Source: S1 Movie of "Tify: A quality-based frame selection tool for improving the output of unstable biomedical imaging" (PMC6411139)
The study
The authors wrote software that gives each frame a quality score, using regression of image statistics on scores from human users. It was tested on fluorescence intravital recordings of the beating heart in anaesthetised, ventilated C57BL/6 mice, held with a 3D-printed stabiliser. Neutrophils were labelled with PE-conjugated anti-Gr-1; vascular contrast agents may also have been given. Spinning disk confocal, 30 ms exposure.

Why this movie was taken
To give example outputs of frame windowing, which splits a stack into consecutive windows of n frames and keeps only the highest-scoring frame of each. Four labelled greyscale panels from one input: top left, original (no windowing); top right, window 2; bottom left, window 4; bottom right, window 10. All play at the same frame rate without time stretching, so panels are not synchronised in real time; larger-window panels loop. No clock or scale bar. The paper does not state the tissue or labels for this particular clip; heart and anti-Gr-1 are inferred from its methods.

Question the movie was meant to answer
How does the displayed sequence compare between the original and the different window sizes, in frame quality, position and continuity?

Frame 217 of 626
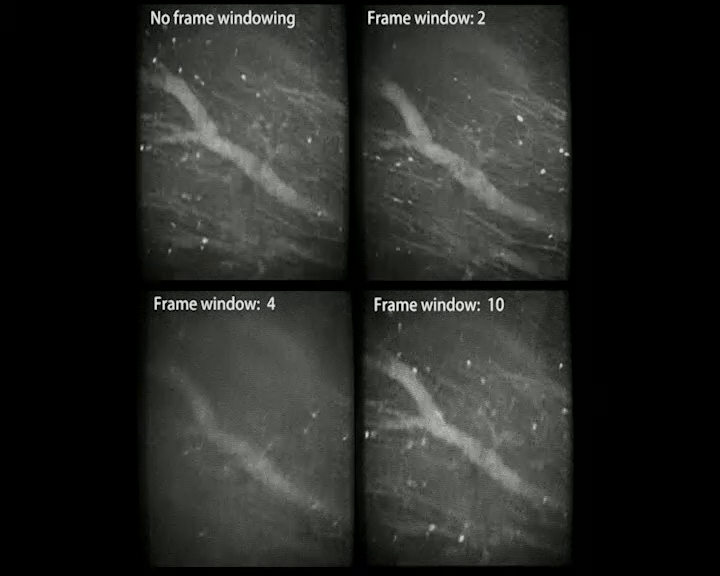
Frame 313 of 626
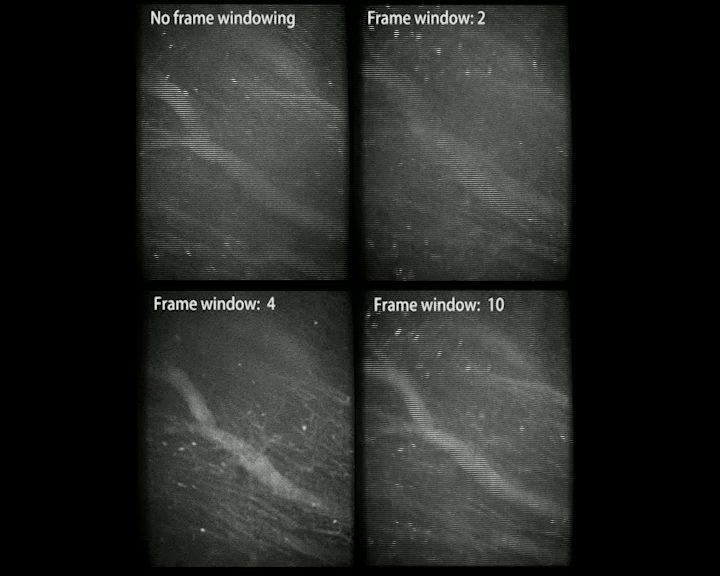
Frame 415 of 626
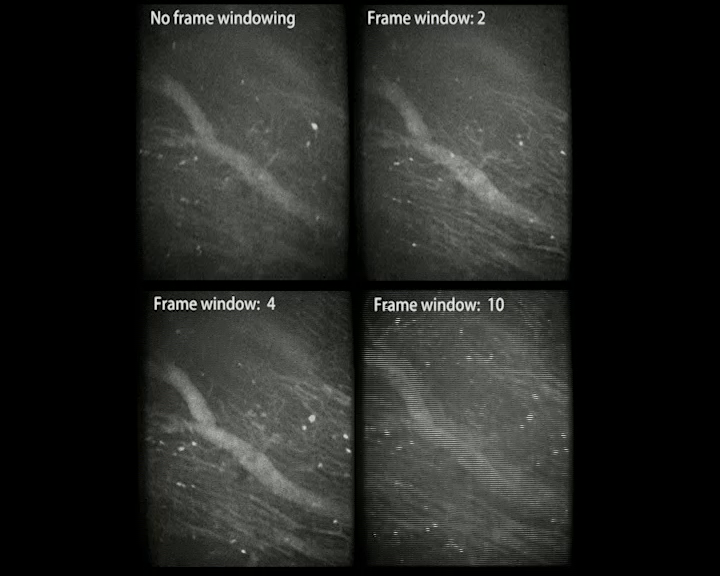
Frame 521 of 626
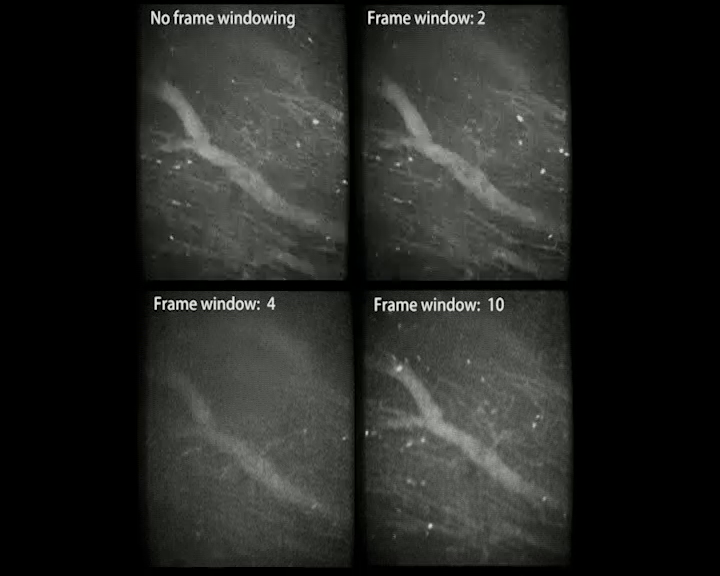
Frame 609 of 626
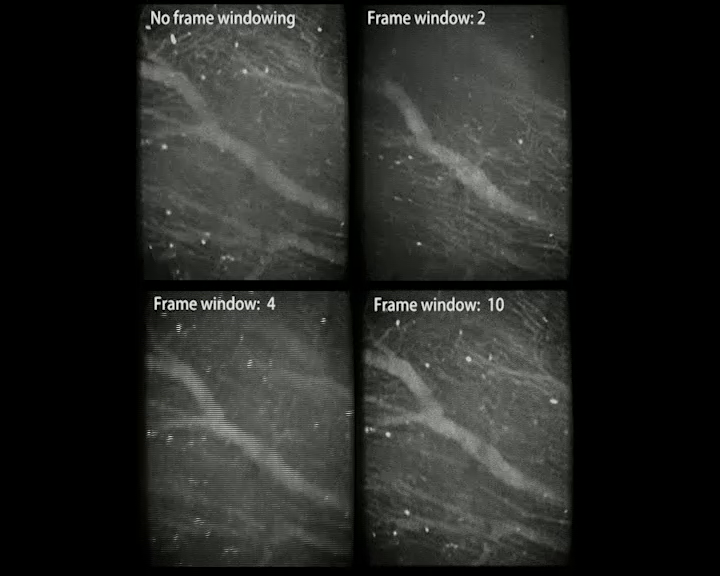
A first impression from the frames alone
A labelled cell appears beside the side branch, shifts slightly and then stays: a possible arrest caught as it happens. The site was dark in earlier focused views. A spot appears at 381, moves slightly and remains to 609, about 2.7 s if 30 ms exposures were continuous. Neutrophils are known to arrest in small coronary venules and capillaries. The abrupt stop with a small settling movement fits arrest or capillary lodging by inference. It was the only newcomer noted to stay, among cells that travelled through. The duration is too short to call firm adhesion.

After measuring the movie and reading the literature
A labelled cell arrives, settles and stays put
In a film of what is probably a beating mouse heart, one glowing cell appears next to a small vessel branch, shifts a few pixels within about 0.6 seconds, and is then seen at nearly the same place in every clear frame for the last 6 to 7 seconds, though the clip is too short and too flat to say why it stopped.

The cause of the stop cannot be tested here: the clip has one plane, no visible flow or vessel wall at the site, and ends within about 7 s. What can be tested is whether a labelled cell came to rest beside a small branch, or whether heart motion and focus only made it seem so. I compared focused frames and measured the site against two resident bright cells close by.

The arrival is real for this one cell. It is detected in 0 of 76 focused frames before frame 377 and in 49 of 49 from 401 to 607. Relative to the residents its brightness rises from a tenth to about eight tenths. The residents, and a third near the edge, keep similar signal-to-noise. S2 and the window-4 panel show the same step, but they come from the same recording, so they confirm the pixels only. A whole-field search found no other strong lasting appearance at the times tested.

The cell was absent at 375 and present at 381, with two blurred frames between. With heart deformation removed, it was 8.0 px from its later site at 381, beyond the largest error for later frames (6.0 px). At 385 it was 4.2 px away, within that largest error. So a shift is supported, mainly by one sharp frame; its smoothness is not. Afterwards the offset drifts about 2 px and relative brightness rises from 0.69 to 1.04, which speaks against a perfectly fixed cell at a fixed depth. The first reader's 2.7 s is wrong; 381 to 609 is about 6.8 s at 30 ms.

Other cells behave differently. Of two newcomers tracked, one stayed; the other crossed the right half and was gone by 583. A cell held there from the start had left its place by 531. Several seconds at rest in this field does not mean lasting adhesion.

The best reading is that a labelled leukocyte entered a small vessel, moved a short way and stopped for the rest of the clip. That it is a neutrophil inside a vessel is inferred from the paper's methods. Adhesion, mechanical lodging and a pause all fit, and a resident coming into focus is unlikely but not excluded.

The source paper is about software; in the text read and in all five figures the event does not appear. The same group's physiology paper reports adherent and 'patrolling' neutrophils in heart capillaries, even in sham hearts, with a 30 s criterion that a clip of about 19 s cannot meet. This is one clean example of a known behaviour; only the timed stop is new, and it is of modest interest unless the authors' raw stacks show more of them.

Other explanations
1. A resident brought into focus by depth drift (about 0.08). Against: three neighbouring residents keep similar signal-to-noise, absence in 76 of 76 earlier focused frames, and a sideways shift at first sighting. For: relative brightness rises over the clip. No z data, so not excluded.
2. Carried in from beyond the left edge by drift (about 0.02). Against: offsets use landmarks 26 px away and a resident nearer the edge is present throughout.
3. Compression or windowing artefact (under 0.01). Against: same step in S1 original, S2 original and the separately selected window-4 panel.
4. Confusion with the bright newcomer in the right half at 381. A different cell: relative to its own resident it goes from (-16, +8) at 411 to (-15, +34) at 555 and is gone by 583. Of the two newcomers tracked, 1 of 2 stayed.
5. Long pause in slow transit: not excluded. A cell held in the right half from frame 1 is bright until 503 and gone from its place by 531.
6. The apparent shift is heart deformation. Unlikely for 381 (8.0 px against a maximum error of 6.0) but open for 385 (4.2 px).

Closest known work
Nearest: PMC6803816 (opened, passages). Same Birmingham group, stabilised beating mouse heart, same PE anti-Gr-1 clone. Reports free-flowing and adherent neutrophils (static >30 s), about 60-70 adherent cells per field even in sham hearts, adhesion in capillaries, and 'patrolling' neutrophils moving short distances along a capillary. Same: the class of event. What is left as new: only the timed sub-second stop of a single cell, which the passages read do not describe; its movies were not seen.
PMC11367956 (opened, passages): LysM-GFP heart window; adhering, crawling and flowing neutrophils at 15 frames/s.
PMC6207786 (opened, passages): rat heart; leukocyte velocities, and leukocytes blocking microcapillaries after ischaemia-reperfusion.
PMC6901937 (opened, passages): review of cardiac intravital imaging.
PMC6699825 (not opened): neutrophil arrest under flow in cremaster venules.

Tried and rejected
First took the bright spots right of the main vessel as the site: one is a resident from frame 1, the other a mover that leaves. A matching attempt failed on blank end frames and was redone; one script lacked a library. A spot count rose from about 1.3 to 3.1 per frame at 379-450 and fell back; it depends on frame quality, so nothing is built on it. The earlier statement that the cell held within 1 px to 595 was narrowed: that is the scatter in one heart phase, and across phases there is a slow drift of about 2 px. The raw shift of 6.9 px was replaced by the deformation-corrected 8.0 px.

